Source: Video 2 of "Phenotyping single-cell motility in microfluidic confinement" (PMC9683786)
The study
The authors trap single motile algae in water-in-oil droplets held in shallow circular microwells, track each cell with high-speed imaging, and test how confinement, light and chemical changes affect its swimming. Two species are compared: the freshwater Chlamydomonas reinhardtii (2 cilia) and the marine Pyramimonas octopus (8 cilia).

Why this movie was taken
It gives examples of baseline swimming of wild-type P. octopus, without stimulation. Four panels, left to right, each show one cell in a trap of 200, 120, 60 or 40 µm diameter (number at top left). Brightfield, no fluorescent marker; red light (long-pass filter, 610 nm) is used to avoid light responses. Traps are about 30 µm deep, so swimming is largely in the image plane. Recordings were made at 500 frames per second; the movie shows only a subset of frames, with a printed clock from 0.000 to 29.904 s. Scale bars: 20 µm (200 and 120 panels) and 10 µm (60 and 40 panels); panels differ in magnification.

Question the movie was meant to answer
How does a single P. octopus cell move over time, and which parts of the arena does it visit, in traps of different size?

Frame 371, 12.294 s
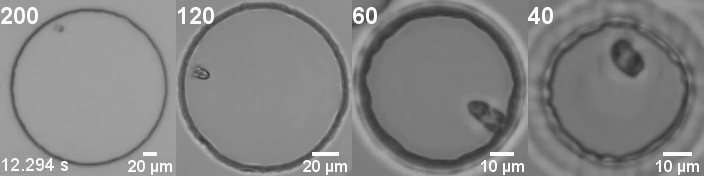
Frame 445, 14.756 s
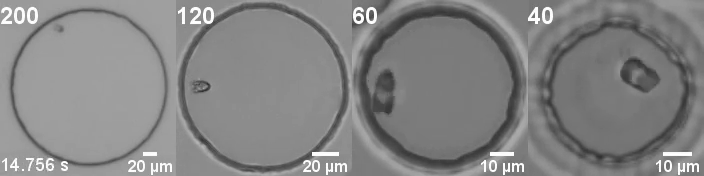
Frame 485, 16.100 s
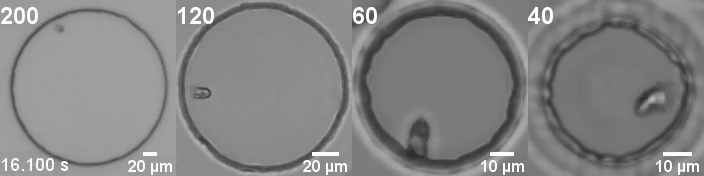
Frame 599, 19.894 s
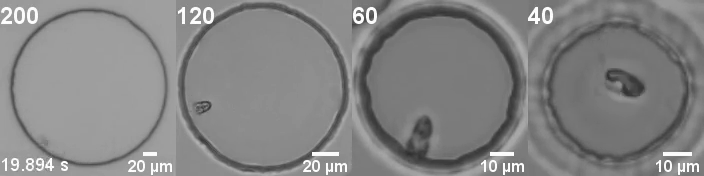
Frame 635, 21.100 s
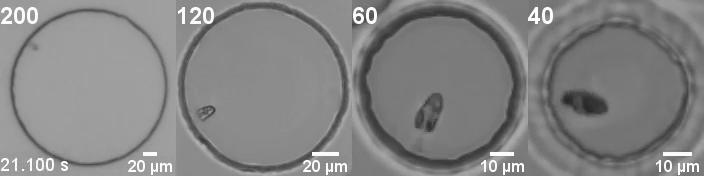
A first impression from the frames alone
Slow one-way creep along the wall while the cell rolls nose-in. Seen: from about 11.7 to 25.55 s the cell stays nose-in and its profile keeps changing, while its centre moves only counterclockwise down the left wall, roughly 35-40 µm in total. The rate is about 3-4 µm/s until about 21.7 s and clearly lower after that. The body axis turns with the wall so the notched end keeps facing it. At the right wall this cell held position both when truly stopped (4.6-8.1 s) and when pinned and active (9.2-11.0 s), so a steady drift of the whole droplet is unlikely. Inference: with the roughly 0.27 s recurrence from the notes, the creep is about 1 µm per turn, far less than rolling without slipping, so ciliary torque may couple weakly to a wall, floor or ceiling and give a handed drift. This would be a third way of moving, separate from running and resting. The slowing may mean that ciliary activity declines, or that the outstretched cilia reach a small fixed blemish further down the wall.

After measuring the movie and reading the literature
Spinning alga creeps slowly sideways along wall
In one bout of one cell, an eight-ciliated alga stalled head-on against its droplet wall kept turning about four times a second and slid about 43 µm one way along the wall in 14 seconds, whereas in two shorter head-on bouts it turned as fast without sliding.

What cannot be settled comes first. The cause of the creep needs spin sense, depth, flow tracers and many bouts, and none of these is in the movie. The creep itself was seen in 1 of 3 clear nose-in spinning bouts, all of one cell, and in none of the three other movies opened.

A Pyramimonas octopus cell in a 120 µm droplet runs along the wall at about 336 µm/s, then stalls at about 11.7 s with its ciliated end against the left wall until about 25.5 s. It is not resting. Axis wobble and body texture both repeat at 3.7-3.8 Hz, and the same texture test finds no rhythm in two stopped bouts. I infer turning about the long axis, as free cells of this species do. While it turns it slides 42.5 µm counterclockwise at constant radius. The first reader's description holds, with a refinement: about 7 µm/s on landing, 3.23 ± 0.19 µm/s from 13 to 21 s, a jump of 4-5 µm, then 1.00 ± 0.52 µm/s. That last phase is no faster than the drift of a resting cell in Video 4.

The strongest evidence speaks against spin alone. At the bottom and right walls the same cell turned at 3.5-3.7 Hz with no measurable creep, and no window of equal length in the creep before 21 s was that flat. When the creep slowed, turning fell only 4%, so tiring cilia are not supported. The stopped cell in the same droplet moved at 0.17 µm/s, which argues against droplet flow as the source of 3 µm/s, though not of the late phase.

I favour a stalled swimmer with a small sideways imbalance: about half a degree would do. This is inference. My tilt readings are too coarse and do not rank with rate, and local wall slope does not predict it. Nearly complete slipping against floor or ceiling remains possible, but focus shows no depth difference. The 40 µm cell drifts both ways and reorients, so it is a lead only.

The paper sorts movement into run, stop and shock, and counts wall circling as running. None of the passages or figures I opened, including the PO supplements and the checklist, separates a stalled, spinning, creeping cell. Ciliates sliding on surfaces are known, from search openings only. The event is real; the nose-in turning is the repeated part (3 of 3 bouts, one cell), and a handed creep is not established as a rule.

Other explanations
1. Spin torque coupled to floor or ceiling, a nearly fully slipping roll (first reader's idea), about 25%. For: one-way drift during turning, about 0.8 µm per turn, roughly 2-3% of no-slip rolling for a body about 10 µm wide. Against: 2 of 3 equally spinning bouts do not creep; rate changes without spin. It needs those bouts to be at another depth, yet sharpness is alike in all (1.14-1.19), although that is a weak depth gauge. Spin sense unresolved.
2. Droplet flow or rotation, about 15%. Against: the same droplet's stopped cell moved at only 0.17 µm/s and both flat active bouts stayed put. For: resting cells do drift, 0.5-0.8 µm/s in this droplet at the end and 0.86 µm/s in Video 4. It can account for the late phase, not for 3.2 µm/s unless flow was local or changed.
3. Stage drift or tracking error, under 3%: wall static; other bouts flat.
4. Declining ciliary activity as cause of slowing: not supported; turning stays at 3.66 Hz, though individual cilia are unresolved.
5. Cilia touching the wall dent: possible. The slow phase lies 9-17° (about 8-14 µm of arc) short of the dent near 225°. Not testable here.

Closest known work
Nearest opened: PMC9683786 (source; passages read): same species and traps, wall-following at run speed and pooled counterclockwise flux. New here: a stalled, nose-in, turning cell that slides about 100 times slower than its run.
PMC7616082 (opened, passages read): P. octopus spins about its long axis when swimming freely, and slows to a stop by shutting off subsets of flagella with torque imbalance. Same turning; no wall-pinned creep in the passages returned.
Not opened, search openings only: PMC6284593 (Paramecium and Tetrahymena slide on interfaces through shape and ciliary mechanosensing), PMC3794946 (Tetrahymena trapped and slowed at a water-air interface), PMC9586295 (Heterosigma near vertical walls), PMC10300678 (model squirmers near walls). All concern swimmers held or guided by surfaces, in other organisms or models.
What is left as new is one event in one cell.

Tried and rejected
Spin sense from a lateral kymograph: ambiguous at about 4 stored frames per turn. Depth from sharpness and contrast: no difference between bouts. Heading tilt as driver: below accuracy and not ranked with rate. Wall slope as driver: r = 0.03. The 40 µm cell as a depth-reversal test: it drifts clockwise in all 3 pale-textured bouts and counterclockwise in both dark ones, but it reorients and bouts last only 0.8-1.9 s, so this is a lead only. Short duration as the reason for the flat bouts: rejected by sub-windows. First clock reading by free digit matching failed; constrained matching left one repeated time in 451.

